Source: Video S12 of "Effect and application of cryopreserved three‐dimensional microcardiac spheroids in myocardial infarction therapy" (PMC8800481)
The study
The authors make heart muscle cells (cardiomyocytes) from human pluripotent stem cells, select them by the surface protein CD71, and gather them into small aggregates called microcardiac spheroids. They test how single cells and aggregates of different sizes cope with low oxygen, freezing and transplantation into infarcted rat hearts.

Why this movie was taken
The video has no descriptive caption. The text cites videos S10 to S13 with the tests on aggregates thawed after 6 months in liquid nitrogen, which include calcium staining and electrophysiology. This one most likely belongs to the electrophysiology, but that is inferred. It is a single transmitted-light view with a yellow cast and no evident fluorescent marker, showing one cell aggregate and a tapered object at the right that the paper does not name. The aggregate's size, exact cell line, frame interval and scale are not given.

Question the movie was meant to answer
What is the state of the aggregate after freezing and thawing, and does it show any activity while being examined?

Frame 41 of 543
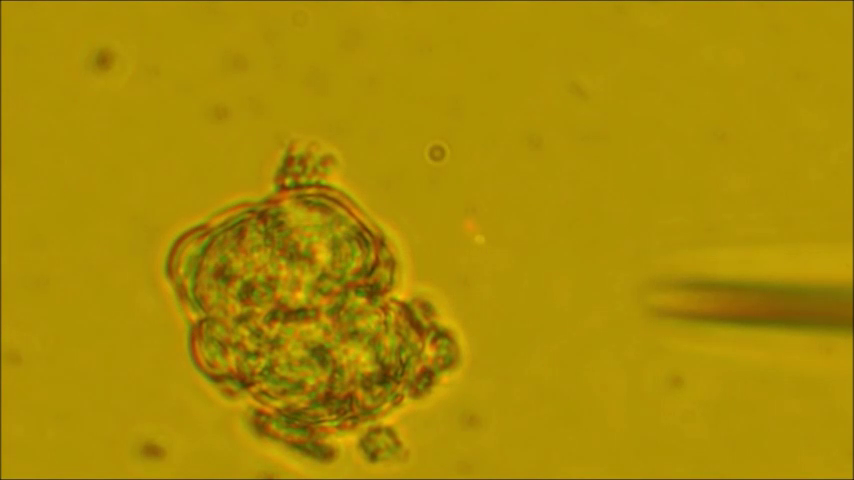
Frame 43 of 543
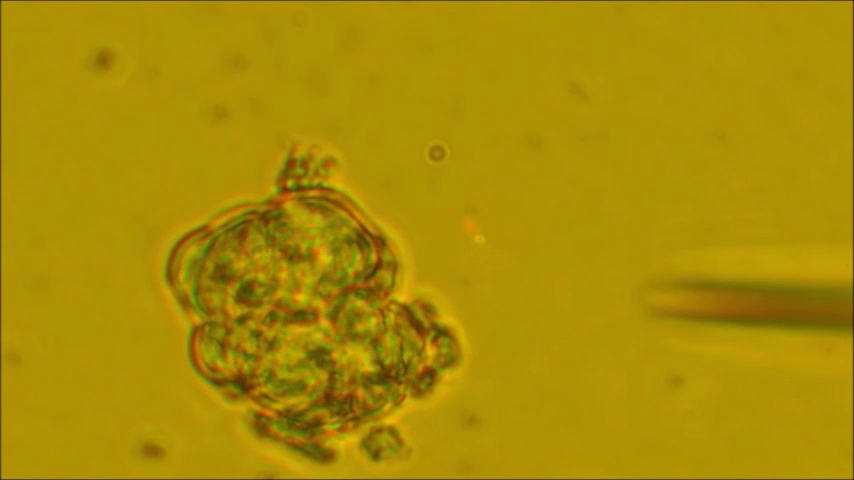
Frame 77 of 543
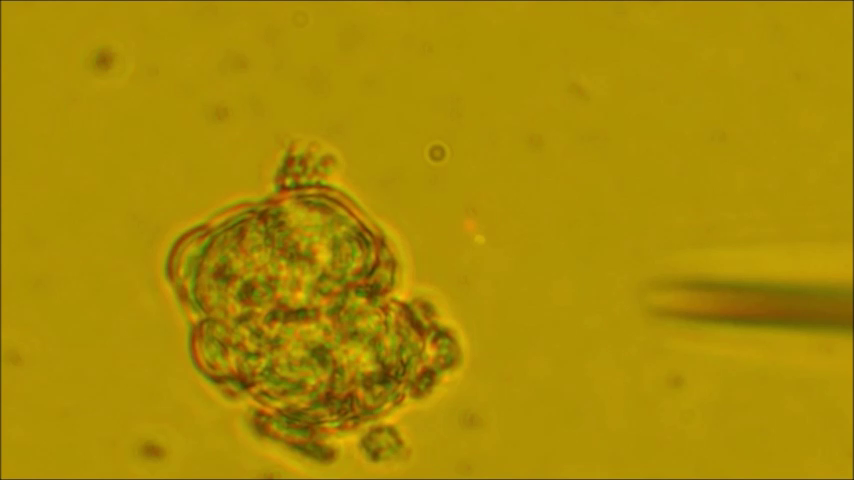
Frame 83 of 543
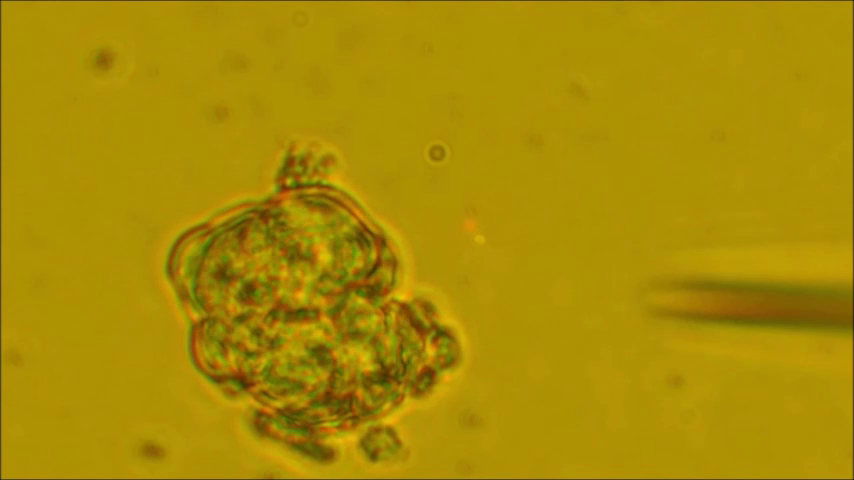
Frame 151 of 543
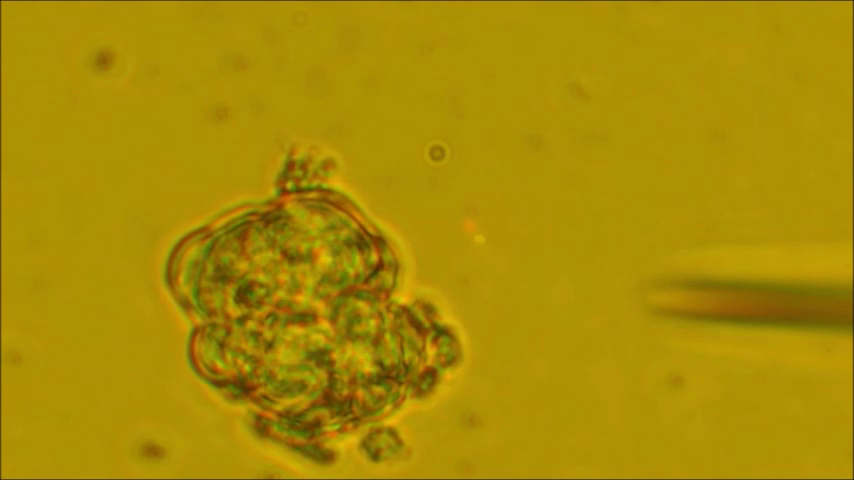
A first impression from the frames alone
Dropped beats come as near-exact two-cycle gaps, like an exit block rather than a random pause. Seen (from the notes): onsets near 8, 43, 78, 150, then after the cut 162, 193, 263, 306, 343, 412, 448, 488, 524. Ordinary intervals are 31 to 43 frames; three long ones are 72, 70 and 69 frames. All three lie close to twice the usual interval, and none is an intermediate length. Known: a pacemaker that keeps firing while one impulse fails to leave it gives gaps that are multiples of the basic cycle. The intervals do not shorten consistently before a gap, and two of the three gaps exceed twice the interval before them, so a Wenckebach-type pattern is not supported. Inference: a small pacemaking group may intermittently fail to drive the larger mass, for instance through gap junctions weakened by thawing. Three gaps cannot separate this from a pacemaker that pauses, or from calcium release too weak to move the cells.

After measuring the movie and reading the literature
Thawed heart-cell cluster skips three beats
In one film of one thawed cluster of human heart muscle cells, 3 of 11 measurable beat-to-beat intervals last almost two usual cycles (69-72 against about 36 frames), and the film cannot show why the beats are missing.

What the exit-block idea needs, voltage or calcium during the gaps, was not recorded here and cannot be supplied.

The film shows one thawed cardiac spheroid, about 100 um across, approached by a patch pipette; Figure 1H shows the same aggregate and names the pipette. The first reader's timing holds. A detector based on the contraction displacement field finds 13 beats and 11 usable intervals: eight of 31-42 frames (mean 36.6) and three of 72, 70 and 69. Both lobes contract together and fall silent together. In the two later gaps the contraction signal stays at or below 0.03, against 0.7-1.5 in beats. Frozen frames do not explain it.

Two of three gaps are clean. The first overlaps a jolt beginning at frame 108, just before a beat was due near 113; local motion there is as large as in a beat, so a weak event could be hidden. The 332/333 jump may be a splice; dropping that interval changes the ratios little.

The cause is untested. The gaps are 1.88-1.97 cycles, which suits a clock that misses once better than a broad random pause, but a pause with one preferred length near 70 frames fits slightly better. In the third gap, the only one where the local test covered the expected time, no spot moved in a beat-like way. A pacemaker that fired would have done so without visible contraction or out of focus. Beats after gaps are large in two of three cases, so failed calcium release is also open.

Handling cannot be blamed on these counts: all three gaps overlap a jolt, refocusing or the pipette at the cluster, but so do six of eight ordinary intervals.

Dropped beats were not seen elsewhere: 0 of 431 intervals at 53 sites in the calcium film of thawed aggregates, and 0 of about 18 in the voltage trace S13, too few for significance and not known to be the same aggregate. S10 gave no usable count. No unfrozen control was measured, so freezing is not implicated.

In the parts read, the source paper reports viability and action-potential types, not beat timing; the Figure S4 image was not seen. Isolated pauses are known in cultured cardiomyocytes, as are irregular beating and phase resetting. I judge this a real but ordinary irregularity in one aggregate, a new case of a known kind.

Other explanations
(1) Exit block from a pacemaker that keeps time: about 0.2. For: 3 of 3 gaps at 1.88-1.97 cycles; a clock-with-one-miss model beats a broad uniform pause by a Bayes factor of 87-323. Against: models were chosen after seeing the data; a single preferred pause near 70 frames fits slightly better (factor 0.66); no local contraction in gap 3, so the pacemaker would have to be non-contracting, too weak to see or out of focus.
(2) Electrical beat without contraction: about 0.15. For: beats after gaps score 1.47, 1.22, 1.50 against 1.07-1.32 for other clear beats, as rested calcium stores could give. Against: n = 3, one of them ordinary, and the pipette contact changes over the film; 0 of 431 failures in S11.
(3) Hidden weak beat: possible for 1 of 3 gaps (gap 1); a full-sized whole-mass beat is excluded in gaps 2 and 3. About 0.1 for gap 1.
(4) Editing or frozen frames: about 0.03; cuts shorten intervals and frozen runs are at most 2 frames.
(5) Wenckebach: intervals before the gaps (35, 35; 31; 42, 38) give no clear trend; too few to test.

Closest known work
Nearest opened: PMC9541716, murine cardiomyocyte cultures with irregular beat intervals including isolated long pauses, and rate changes on stretch and release. Same: spontaneous pauses in beating cardiomyocyte preparations. Differs: mouse, flat cultures, a wide range of intervals. Left as new: only that one thawed human spheroid shows three gaps near two cycles.
PMC8178324 (opened): beat-interval variability of hES-derived clusters from video; passages read do not address doubled intervals.
PMC6773847 (opened): beat-rate variability of hESC/hiPSC cardiomyocytes on electrode arrays; no thawed aggregates in the passages read.
PMC8802108 (opened): drug-induced extreme intervals and long pauses in hPSC-CM clusters; needs drug.
PMC12900431 (opened): hiPSC-CM spheroids reset phase after a stimulus; optical pacing, not touch.
PMC8346174 (opened): arrhythmia and cessation of firing in mutant iPSC-CMs.
PMC6864514 (not opened): source-sink mismatch in engineered pacemaker tissue.

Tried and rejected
Handling as the cause: my first version leaned on it, but 6 of 8 ordinary intervals also overlap handling, so it is withdrawn as a favoured cause. Raw frame differencing rejected: jolts and focus changes give equal peaks. Distance-to-median and principal components fail during refocusing. First S13 peak detection missed peaks, a check returned nothing; redone as a kymograph with frames read by eye. S10 onset counting mixed neighbours; several S10 traces have periods near 88-97 and others near 46-50 frames, a ratio near 2 that could be chance or 2:1 capture and was not tested. S11 is effectively sampled every 6-7 frames, coarse but enough to see a doubling of 34 frames. Fisher tests: S12 vs S13 p = 0.07-0.25, not significant (with tables that counted 3 of 14); S12 vs S11 p = 1e-5, overstated because intervals in one aggregate are not independent. The frame-9 beat gave NaN in a check for lack of an earlier flank. A leading local contraction was sought and not found in gap 3.

